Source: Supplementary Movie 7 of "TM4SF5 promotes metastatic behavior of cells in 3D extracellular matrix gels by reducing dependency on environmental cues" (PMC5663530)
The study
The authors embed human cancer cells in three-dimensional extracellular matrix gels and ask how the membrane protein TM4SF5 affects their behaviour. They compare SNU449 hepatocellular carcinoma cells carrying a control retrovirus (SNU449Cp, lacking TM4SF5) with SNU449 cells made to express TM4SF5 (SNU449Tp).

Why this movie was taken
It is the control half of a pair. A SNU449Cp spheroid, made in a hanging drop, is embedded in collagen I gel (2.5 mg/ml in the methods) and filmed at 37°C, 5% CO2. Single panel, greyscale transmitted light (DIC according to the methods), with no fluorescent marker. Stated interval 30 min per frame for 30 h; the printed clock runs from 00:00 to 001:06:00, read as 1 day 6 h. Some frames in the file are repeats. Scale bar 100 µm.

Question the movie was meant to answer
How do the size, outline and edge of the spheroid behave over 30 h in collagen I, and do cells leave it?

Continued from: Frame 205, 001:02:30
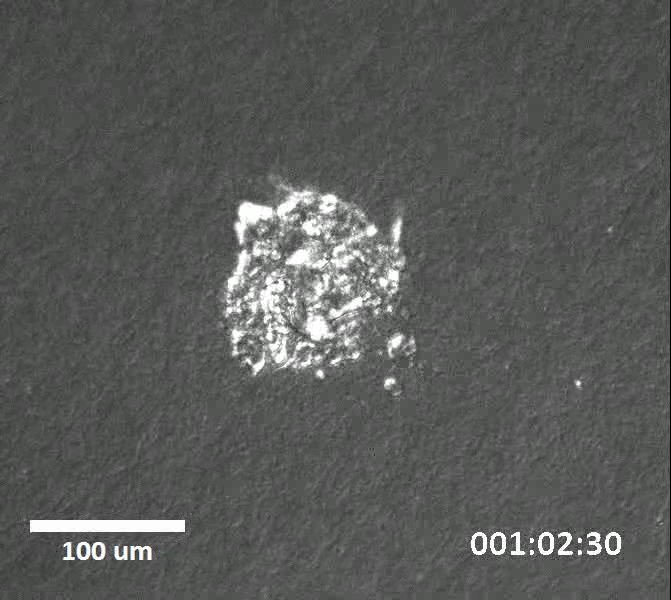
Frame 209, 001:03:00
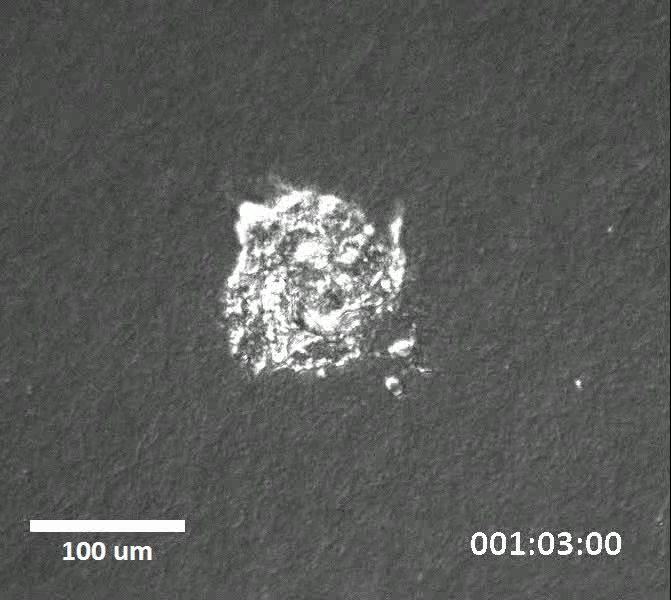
The separated cell beyond the lower flank has stopped rounding and is spreading again. In 30 min its two-rimmed, roughly 18 µm body becomes an oblique, angular body about 17 µm long and 10 µm thick, and a thin streak appears about 15 µm farther into the collagen. The cell has probably renewed its integrin grip and sent out an actin-driven process, although the streak's link to it is faint and could be a tensed fibre. Re-spreading makes the lost adhesion, mitosis or early death raised at 02:30 less likely explanations, and the earlier withdrawal looks like part of a retract-and-probe cycle. The body itself has not advanced, and granular material near it leaves a tether possible.

Cohesion strengthens on the lobe side, where the angular corner cell merges with both neighbours and the clefts fill. The process beside the blunt corner thickens at its base without lengthening. The interior pattern also changes, but overlapping cells or focus prevent tracing it. Overall size is unchanged.

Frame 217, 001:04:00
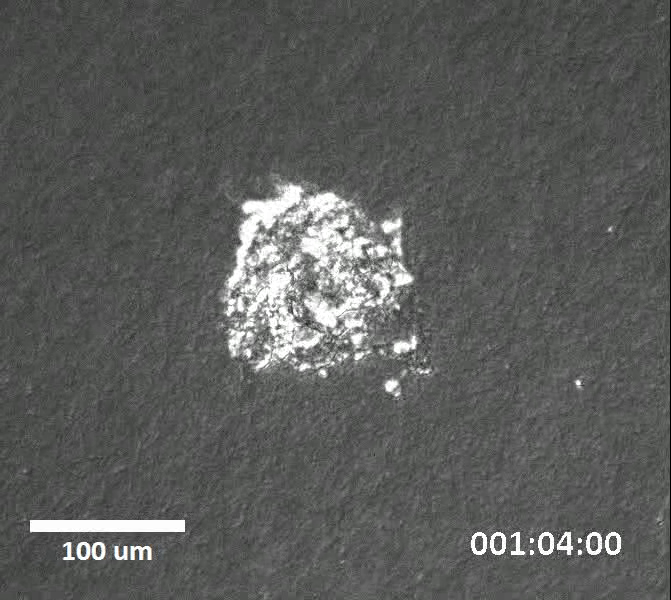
The cluster's edge cells keep remodelling their contacts with the collagen without carrying the mass outward. Beside the blunt corner, the tapering process changes form: its fine tip fades and shortens by several micrometres, while bright material gathers near its end, already by 03:30, into an angular body about 12 µm wide joined to the cluster by a thin strand. Cytoplasm may be flowing into an anchored process, or the tip may be contracting back. Just below, a sharp point emerges about 5 µm by 04:00, leaving a concave edge between the two. Actomyosin tension strung between two collagen adhesions would give this shape, although the gel as a whole is not drawn measurably closer, so any pull must be local or weak.

The separated cell stays in place and becomes more compact, with a short spur, while the streak ahead breaks into granules. The re-spreading at 03:00 has therefore not produced migration; blebbing, fragmentation or a retracting process could explain the granules.

At the knobbly end, the corner cell flattens into a band along its neighbours, maintaining cohesion, while the lower rim becomes granular again. Overall size is unchanged.

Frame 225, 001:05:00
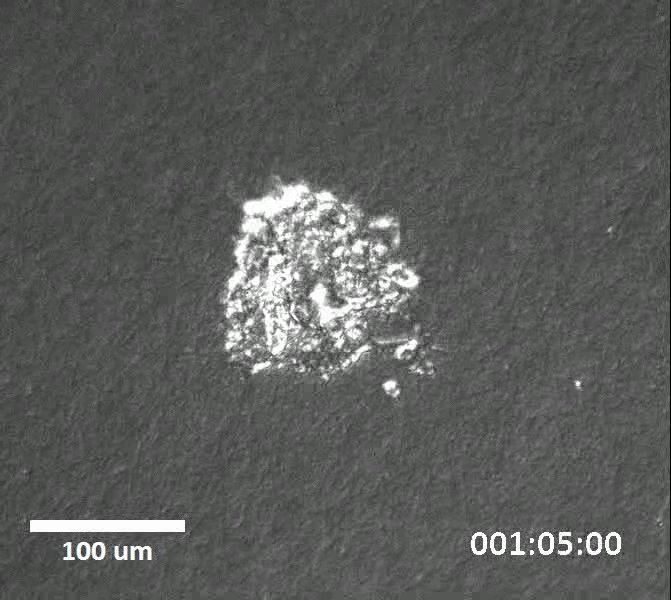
The cluster's edge cells are remaking their links along the matrix-facing side: one link gives way as another appears. Below the blunt corner, the sharp point swells by 04:30 and becomes a bright-rimmed, rounded body about 18 µm across by 05:00, bulging some 4 µm outward. The strand strung between it and the process above fades, and a notch replaces their concave edge. That cell probably released its anchorage and rounded up under cortical contraction; a large bleb, mitotic rounding or early death would look similar. The process above keeps a short, squared end but loses its fine tip, so it is not advancing.

At the lower flank, a thin straight line about 20 µm long is clear by 04:30, running from the outer end of the separated cell back toward the cluster, and the cluster's rim beside it straightens by 05:00. This revives the tether possibility and makes complete separation less certain, although a tensed collagen fibre fits too. The cell turns paler and more irregular without migrating away. On the lobe side the smooth rim breaks up near the knobbly end. Overall size is unchanged.

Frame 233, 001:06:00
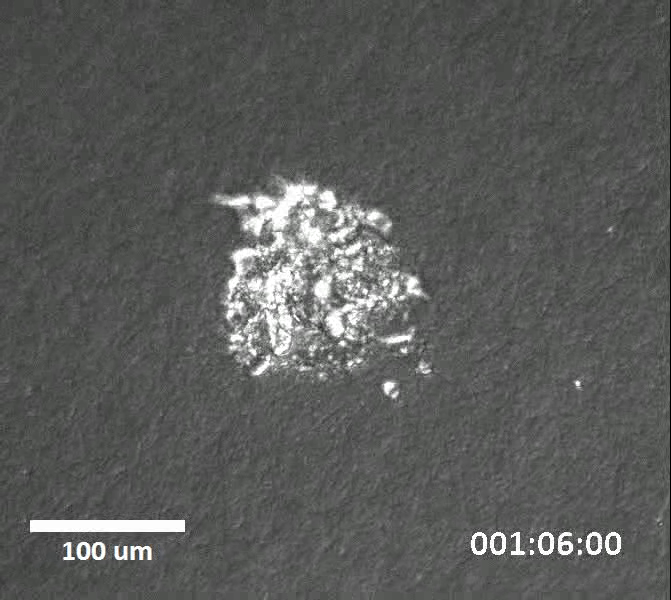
The cluster's edge cells end the movie probing new matrix. At the lobe-side corner of the knobbly end, a thick process appears by 05:30 and its tip advances more slowly afterward, reaching roughly 20 µm into the collagen by 06:00 while a notch opens below its base. Actin-driven extension with integrin grip is likely; an elongated cell swinging outward would look similar.

Beside the blunt corner, the angular process draws back about 6 µm toward the cluster. The rounded body below loses its bright ring and sends out a short point by 06:00, so re-spreading now seems likelier than mitosis or death.

The separated cell loses its distinct body. By 05:30 its ring has narrowed to an oblique limb joined to the outer end of the straight line, and by 06:00 only a remnant about 5 µm wide is left there, while the line itself has thickened into a bright bar about 20 µm long. The cell may have drawn its body onto this fibre or tether, or it may be shrinking or fragmenting beside it; nothing moves outward. The mass now spans about 125 µm and its projected area is roughly a quarter larger than at the start. Over 30 h the cluster remodels and probes while spreading slightly, and few if any cells leave: two rounded bodies about 10 µm across beyond the lower flank could be small cells or fragments.

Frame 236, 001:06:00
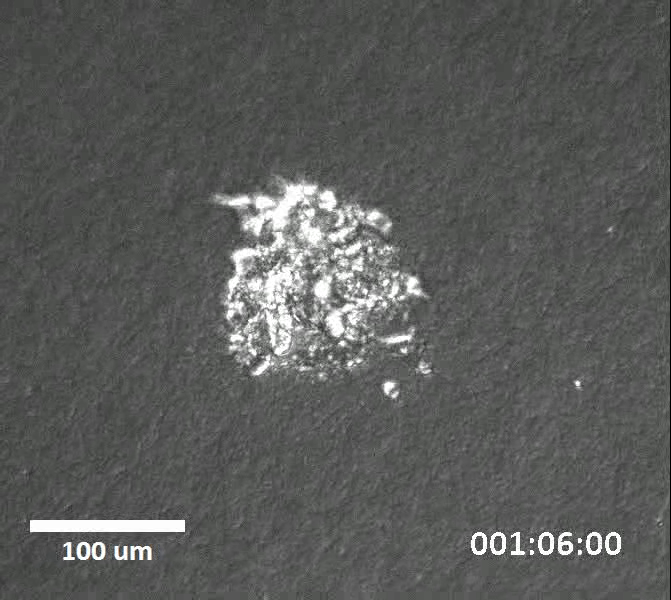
The cells show no new behaviour here: the clock still reads 001:06:00 and the cluster, its processes and the bodies outside it are unchanged, so this is a repeat of the final frame. It adds no elapsed time and cannot show that the process at the knobbly end or the short point below the blunt corner has stabilised.

The fate of the separated cell stays open. It may lie flattened in the bright bar, possibly still tethered, or survive only as the small remnant beside it, and without a nuclear or viability marker the two rounded bodies beyond the lower flank cannot be told from fragments. The end state therefore supports a mostly cohesive cluster whose edge cells probe collagen late, with little if any escape. What TM4SF5 changes can be judged only against the companion spheroid.

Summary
The cluster, probably SNU449Cp cells lacking TM4SF5, behaves as a balance between cell cohesion and traction on collagen I. Cohesion dominates first: from 00:00 to about 04:29 the cells draw in the separate lobe and fill clefts, probably by enlarging their junctions under cortical actomyosin tension. The surrounding collagen meanwhile creeps about 1.3 µm toward the cluster by 12:00 and then stops, which suggests early but weak pulling. From about 05:00 to 20:30 stretches of rim smooth, loosen and re-seal, and short points come and go, while the mass slowly widens. From 21:00 the edge cells send processes into the gel, first at the lower flank, then beside the blunt corner and at the knobbly end, probably by actin-driven extension with integrin grip. Several retract. One cell-sized body pulls away from 24:30, rounds up by 26:30 and re-spreads by 27:00; by the end it has dwindled to a small remnant beside a bright bar that may be a tether, a fibre or its own flattened body. A thick process about 20 µm long grows from the knobbly end after 29:00. Adhesion molecules and viability were not visualised, and force is inferred only from gel movement.

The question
The movie answers partly. Size is clear: the cluster does not shrink over 30 h. Its projected area rises from about 8,500 to 10,500 µm², roughly a quarter (17 to 32% depending on where the edge is drawn), mostly after about 12 h. Outline is also clear: the lobed cluster becomes rounder by 09:59, but its edge never becomes lastingly smooth and carries processes at 001:02:30 and 001:06:00. Cell exit is unresolved. At 001:02:30 a rounded body lies about 15 µm beyond the cluster, but a possible tether, and small bodies that could be fragments, prevent a firm count. Escape is therefore little, if any, and no sustained migration is seen. In the companion movie, labelled as TM4SF5-expressing, processes stand at both flanks by 14:29 and around most of the rim by 20:29, and one spindle-shaped body lies clear of the mass by about 28 h. That fits more invasion with TM4SF5, but it is a single pair, and the companion starts about 1.6 times larger in area.

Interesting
1. The cells draw in collagen within the first 12 h, yet edge cells begin sustained probing only after about 21 h. Some grip therefore probably exists early, and the delay may reflect junctions that hold, slow proteolysis or too little force. In another system, fibrosarcoma spheroids in 2 mg/ml collagen moved beads about 68 µm inward in 7 h before invading (PMC4791242), some fifty times the displacement here. The order of events is fairly clear, its cause unknown. Bead tracking with labelled actin, with and without myosin, integrin β1 or protease inhibitors, across many spheroids would test this.

2. The separated cell withdraws its process, rounds up, re-spreads and then loses its distinct body without travelling. Its forward grip may fail before its rear releases, a tether may hold it, or it may be dying. Confidence is moderate for the shape changes and low for the mechanism. Membrane and nuclear labels, a death marker and confocal stacks would distinguish migration, tethering and fragmentation.

3. The cluster fills its concavities while its projected area grows by about a quarter. The cells could be flattening, loosening or proliferating; no division was seen. Confidence is moderate for the growth, because focus and the choice of edge affect it, and low for the cause. Volume measurement in three dimensions, nuclear counts and a myosin inhibitor would separate these.

